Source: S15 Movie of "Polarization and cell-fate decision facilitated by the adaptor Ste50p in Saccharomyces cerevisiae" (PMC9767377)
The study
The authors expose budding yeast to mating pheromone (α-factor), which can make cells arrest in G1 and grow a mating projection called a shmoo, and follow single cells by time-lapse microscopy to see where Ste50p is and how much of it there is.

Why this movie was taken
It is one of a set of single-cell movies used to compare Ste50p levels over time among cells that respond differently to pheromone. The cells are a ste50Δ bar1Δ strain carrying GFP-tagged STE50 on a low-copy plasmid under its own promoter, treated with 2 µM α-factor. Left panel: apparently Ste50p-GFP fluorescence, shown in grey with a dark red to yellow-white colour scale that probably marks increasing signal (no key is given). Right panel: apparently the same field in DIC, showing cell shape. Cells were followed for at least 8 h in this experiment; 10 min intervals are given for a related one, but the interval here is not stated. No clock or scale bar is visible in the frames seen.

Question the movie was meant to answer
How do the Ste50p-GFP signal and the shape of individual cells behave over time in pheromone?

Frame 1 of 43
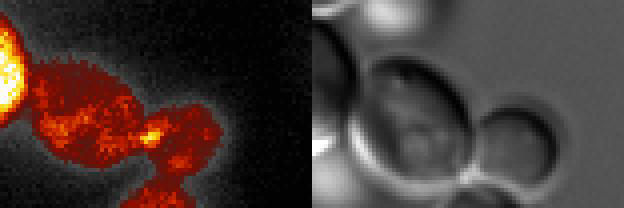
Budding yeast sense mating pheromone through the receptor Ste2, whose G protein βγ subunits recruit the scaffold Ste5 and activate the kinase Ste20 near the membrane. Ste20 switches on the MAPK cascade Ste11, Ste7 and Fus3, which drives mating genes, G1 arrest through Far1, and Cdc42-directed growth of a shmoo. Ste50p is the adaptor that binds Ste11 and helps bring it to Cdc42 and the membrane, so its amount and location could tune how strongly and how long a cell responds. These cells lack the protease Bar1 and cannot degrade α-factor by that route, and their only Ste50p is the tagged copy. The movie asks whether its level tracks each cell's fate.

At the start, a large oval cell and a smaller round partner, probably mother and daughter at or near separation, still touch at a narrow junction, and neither has a projection. Ste50p-GFP is low and patchy through both; the dimmer areas in the larger cell may be vacuole. The strongest signal in the pair is a focus at their junction, perhaps Ste50p at the old bud neck or at a new polarity site. A neighbour beyond the larger cell is far brighter, so Ste50p differs widely between cells, possibly through differences in plasmid copy number.

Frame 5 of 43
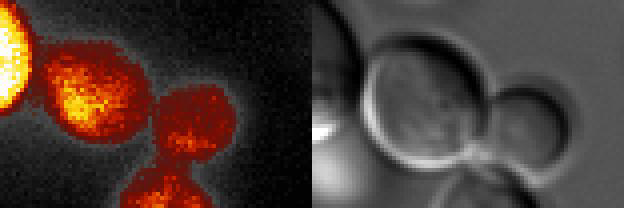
The junction focus is transient, which favours Ste50p at the old bud neck late in division over a stable site for shmoo growth. It is still clear one frame later, gone by frame 3, and the two cells' signals part into separate bodies. That fits completed separation, although the cells remain in contact.

As the focus disappears, the larger cell builds up Ste50p-GFP in a broad off-centre interior region, brightening over two frames and then persisting. The smaller cell stays low, so a general rise in illumination cannot explain this. New synthesis is likely, but a focal shift could add to it. The region could be cytoplasm squeezed between vacuoles, whose outlines become less distinct in DIC, or nuclear enrichment; without a nuclear or vacuolar marker, neither can be assigned.

The larger cell looks slightly less elongated, but its width does not change, so this is as likely to be the start of a tilt as growth. Neither cell has a projection or new bud. Both could be in G1, possibly held there by Far1, but this is too early to call an arrest.

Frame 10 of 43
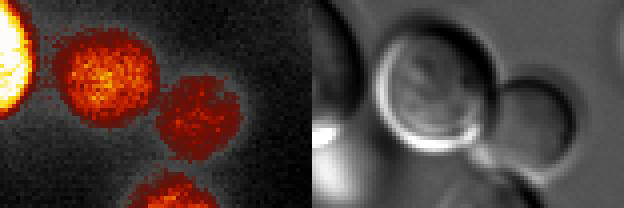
The larger cell keeps building up Ste50p until frame 9, then abruptly loses the concentrated pool. The off-centre region spreads and brightens through frames 7-9, and by frame 10 only a weaker, more even interior signal remains. Because the earlier rise was gradual, synthesis outpacing turnover is plausible. The one-step fall is better read as the cell tilting or leaving the focal plane than as degradation, because its DIC rim thickens and its outline shortens in the same step. The cell below does not dim in parallel, which argues against a simple drop in illumination.

The smaller cell stays low in Ste50p. Its patch near the lower edge gives way to a brief interior focus, clearest at frame 8, and then to diffuse signal. A focus inside the cell that does not last gives little support for a stable cortical polarity site.

The larger cell now looks nearly circular, with rounded, possibly vacuolar structures inside. It has become shorter in view without becoming wider, so it has probably turned toward end-on rather than changed shape. No bud or projection is visible on either cell, although one growing along the line of sight would be hard to see. Continued G1 arrest without established polarized growth is possible but still unproven.

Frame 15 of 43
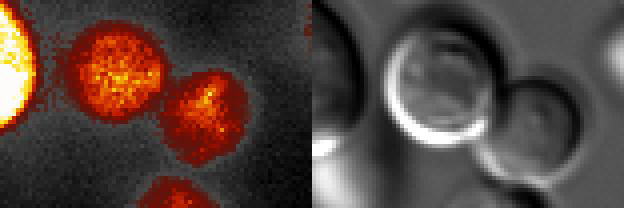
The smaller cell now begins to accumulate Ste50p, several frames after its larger partner did. It is still dim at frame 12. An interior patch then appears on the side away from the partner, becomes a band across the cell at frame 14, and is a brighter central region by frame 15. The neighbour below does not brighten, so stronger illumination is unlikely, though a faint rise in haze over the whole field adds a little to every cell. New synthesis outpacing turnover is the likely cause, and a focal shift could exaggerate it. The signal is internal and changes shape, more like cytoplasm between vacuoles than a cortical polarity patch. The cell is also slightly wider than at the start, so it keeps growing.

The larger cell regains an off-centre pool at frames 11-12, then spreads it more evenly, but its overall signal stays below the frame 9 level. Its DIC rim keeps thickening, so it is still drifting out of focus, and its Ste50p is probably under-read from here on. Its internal structures also shift in DIC, consistent with moving vacuoles.

Neither cell shows a bud or projection, so rising Ste50p in the smaller cell has not yet been accompanied by visible polarized growth.

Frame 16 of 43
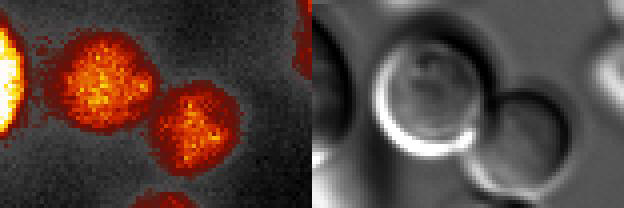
Ste50p stays high in the larger cell and continues to rise modestly in the smaller one, where the central patch of frame 15 has broadened through more of the interior. That spread fits continued synthesis with Ste50p filling the cytoplasm, although one step this small could also come from focus or from vacuoles moving aside.

In the larger cell, a small lobe of Ste50p now extends from the main pool toward the edge facing its partner. It could be an early cortical site, where Ste50p would help bring Ste11 to Cdc42 and Ste20, or simply cytoplasm pushed between vacuoles, whose outlines have changed again in DIC. A single frame cannot decide; a polarity site should persist at the cortex and be followed by outgrowth there.

DIC shows no bud or clear projection on either cell, so both still look unpolarized in shape. The shared displacement of all the cells is field drift, not growth or movement.

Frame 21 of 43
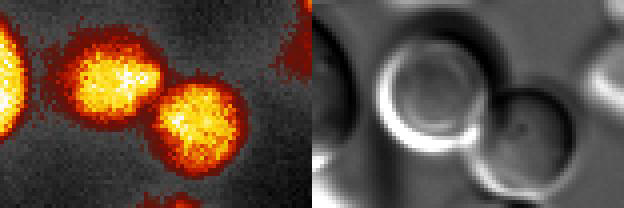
Both cells now accumulate Ste50p strongly and almost in step, the larger rising most between frames 18 and 20 and the smaller between 19 and 21. The bright neighbour beside the larger cell fades at frame 21 while both keep rising, so stronger illumination is unlikely. Synthesis outpacing turnover remains the best explanation, and the smaller cell has nearly caught up with its partner. Pheromone signalling could be driving this, but without an untreated cell the movie cannot show that.

The larger cell's partner-facing lobe has persisted, becoming its brightest region at frame 20 and a blunt extension at 21. This strengthens the case for polarization beside the old division site, whose landmarks can direct shmooing when pheromone is far above the receptor's Kd (PMC4831791). Yet the signal is broad and internal, not a thin cortical cap. Cytoplasm shaped by vacuoles remains possible, and so does a tilt that keeps the partner-facing end nearest to focus. In the smaller cell, dim gaps change sides before the signal fills in, consistent with moving vacuoles.

DIC still shows no bud or projection on either cell, so Ste50p has risen well before any visible shmoo growth.

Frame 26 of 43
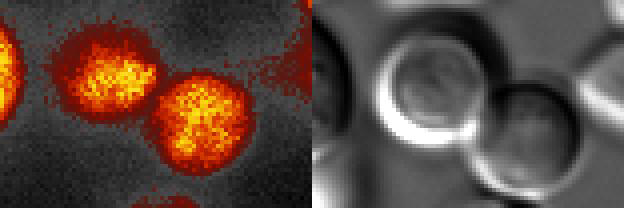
Ste50p stops accumulating and begins to fall in both cells. The larger cell peaks at frame 22. Its pool then shrinks from the far side and lasts longest toward the partner, before that region dims too by frame 26. The smaller cell drops at frames 23-24, partly recovers at 25 and ends below its peak.

Turnover overtaking synthesis could explain this, but the bright neighbour beside the larger cell fades too, and the cell below has almost left the field and can no longer serve as a reference. The larger cell is also well out of focus, its rim thick in DIC. Bleaching, focus or illumination may therefore contribute, and the decline is less securely biological than the earlier rise.

The smaller cell is also slightly broader in DIC and fluorescence, and its whole-cell signal falls less than its concentration, so growth probably dilutes its Ste50p modestly. It enlarges without a bud, consistent with continued growth during G1 arrest.

The larger cell's persistent bias toward its partner still suggests polarity, but the signal remains broad and internal with no outgrowth visible beneath it. Vacuoles excluding Ste50p from the far side, or that side lying further from focus, remain equally good readings.

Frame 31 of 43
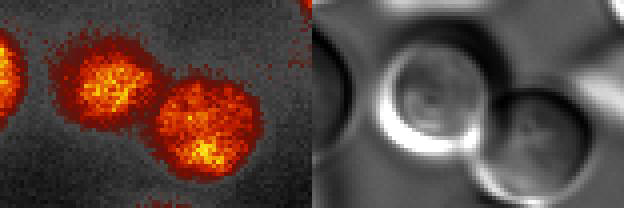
The smaller cell redistributes its Ste50p as its overall level falls. At frame 27 its broad central pool splits around a dimmer zone into two patches, one toward the partner and one toward the opposite lower side. The partner-side patch fades by frame 31, while the lower one persists, though it shifts about. Ste50p could be gathering near a new polarity site, but the patch is broad and lies inside the cell edge with no projection over it, so vacuoles rearranging the cytoplasm are at least as likely.

This cell also keeps widening slowly without a bud. That fits growth during G1 arrest, which would dilute Ste50p.

The larger cell brightens beside its partner at frame 27, then dims, leaving a smaller, more central pool. Its partner-facing bias weakens without a visible shmoo, which gives less support for a stable polarity site there, although the cell is too far out of focus to follow its cortex. The adjacent bright neighbour fades as well, so bleaching or focus remains a possible contributor to the decline.

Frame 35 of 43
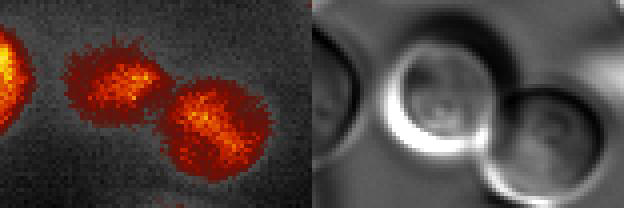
The smaller cell loses the lower Ste50p patch that had seemed to persist, weakening the case for a polarity site there. The patch is clear at frame 32, spreads into branches at 33 and re-forms at 34. By 35 Ste50p lies in a diagonal band from the partner side across the cell, with dim zones on both flanks. Ste50p in cytoplasm squeezed between shifting vacuoles would probably look like this. A rounded structure visible in DIC lies roughly near one dim zone, but there is no vacuolar marker.

The larger cell still holds its strongest Ste50p toward its partner, most sharply at frames 33-34, before the signal softens at 35. A weak or intermittent polarity site remains possible, but no outgrowth is visible, and the cell is far enough out of focus that its partner-facing end may simply be the best-resolved part.

Both cells end dimmer than at frame 31, while the adjacent neighbour holds its level, which makes a uniform loss of illumination less likely. Neither cell shows a bud or shmoo.

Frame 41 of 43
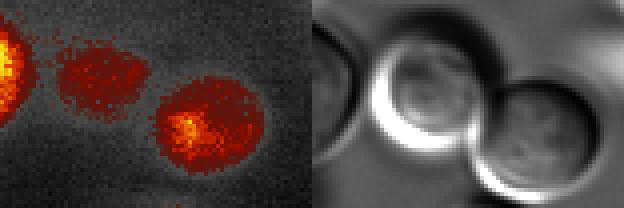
The two cells now diverge clearly in Ste50p. The larger cell, which accumulated it first, runs down, while the smaller one, already level with it or brighter for some frames, keeps a concentrated pool. The larger cell's partner-facing patch is still visible at frame 37, is nearly gone at 38, and leaves a low, fairly even signal through 41. Both cells dim at 38, but the smaller cell largely recovers by 39-40 and the adjacent neighbour holds steady. A cell-specific loss is therefore more likely than bleaching, probably turnover outpacing synthesis. The larger cell is well out of focus by now, so how much it has lost cannot be read from its brightness, and plasmid loss is another possibility.

In the smaller cell, Ste50p passes from a branched band to a wedge at frame 40 and a compact interior pool at 41, leaving the far side dim. Moving vacuoles could shape this, and the pool is too internal to call a polarity site. The cell continues to widen, by about 6% since frame 35.

The larger cell has lost its partner-facing bias with no outgrowth in view, further weakening the case for polarity there. Neither cell shows a bud or shmoo, consistent with prolonged arrest without projection.

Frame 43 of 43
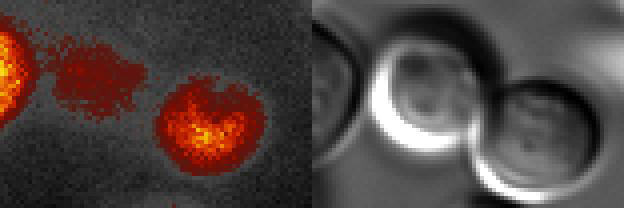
The smaller cell ends the movie by rearranging its Ste50p rather than clearly making more, while the larger cell stays low, so the gap between them persists. The smaller cell's compact partner-side pool extends into a band across the cell at frame 42, brightest away from the partner, and by 43 is a broad crescent cupping a dim zone. Its overall signal only returns to about the level of frame 40, a change no larger than its recent fluctuations. The crescent fits cytoplasm wrapped around a vacuole, and such rapid reshaping within the cell further argues against a cortical polarity site.

Neither cell has visibly budded or formed a shmoo by the end, consistent with long G1 arrest, although no cell-cycle marker confirms it. The smaller cell is about a quarter wider than at the start, which would be roughly twice the volume if it stayed round, so arrest has not stopped growth. In this pair, Ste50p rose and fell without visible polarized growth. The case is strong for the smaller cell, which stayed in focus, and weaker for the larger one, where a projection along the line of sight could be missed. High Ste50p alone was therefore probably not enough for a projection, but two cells cannot establish how its level relates to fate.

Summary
In yeast, α-factor binding to Ste2 activates the Ste11-Ste7-Fus3 cascade, which drives mating genes, G1 arrest and Cdc42-directed shmoo growth. Ste50p binds Ste11 and helps bring it to the membrane. The movie shows Ste50p and cell shape, not pathway activity. Times are frame numbers because the interval is unstated.

At frame 1 a probable mother and daughter have low Ste50p and a focus at their junction, which is gone by frame 3. The larger cell then accumulates Ste50p until frame 9 and drops at frame 10 as it probably tilts out of focus. The smaller cell follows from about frames 13-15. Both rise steeply to high levels at frames 21-22, probably because synthesis outpaces turnover, then decline. The bright neighbour fades too until about frame 31, so bleaching or focus may contribute. The smaller cell enlarges, which would dilute Ste50p. After frame 37 the larger cell becomes dim, while the smaller keeps a pool that changes shape without a clear further rise. Neither visibly buds or forms a shmoo.

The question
The movie answers the question partly. It clearly shows that Ste50p signal changes within individual cells: low at frame 1, higher first in the larger cell, high in both at frame 21, reduced by frame 35, and divergent at frame 43. Shape changes are modest: the smaller cell widens by about a quarter, and the larger cell looks rounder mainly because it shortens in view without widening, more like a tilt than growth. No bud or projection appears, consistent with prolonged G1 arrest. High Ste50p was therefore not sufficient for a visible shmoo in the smaller cell; in the larger, out-of-focus cell a projection along the line of sight cannot be excluded. The movie cannot show whether Ste50p level determines response, because it follows only two cells closely, without an untreated control, cell-cycle marker, confirmed colour scale or focus reference, and with background haze that rises until about frame 30.

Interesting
1. The partners accumulate Ste50p at different times, peak almost together, then diverge. This could reflect cell-specific expression or turnover, or unequal plasmid inheritance. I am fairly confident of the early difference and the shared peak, and less so of the size of the late divergence, because the larger cell has left focus. Integrated STE50-GFP, a constitutive second fluorophore and z-stacks would separate these, and a cycloheximide chase would measure turnover.

2. A Ste50p focus sits at the junction and disappears as the cells' signals separate. A similar brief spot appears at a cell contact in the first two frames of another movie of this study (S10). Ste50p might act at the late bud neck, or the focus might be cytoplasm or overlap. Confidence is modest, from two events. Imaging many divisions with and without pheromone, with a septin or myosin marker, would test it.

3. The smaller cell keeps growing, to roughly twice its volume if it stays round, while Ste50p forms shifting bands and a final crescent. Growth may continue without stable Cdc42 polarity, with vacuoles shaping the Ste50p-containing cytoplasm. The growth is fairly certain; the vacuole explanation is probable but unproven. A Cdc42-GTP reporter, a vacuolar membrane dye and a Whi5 marker for G1 would test these ideas.

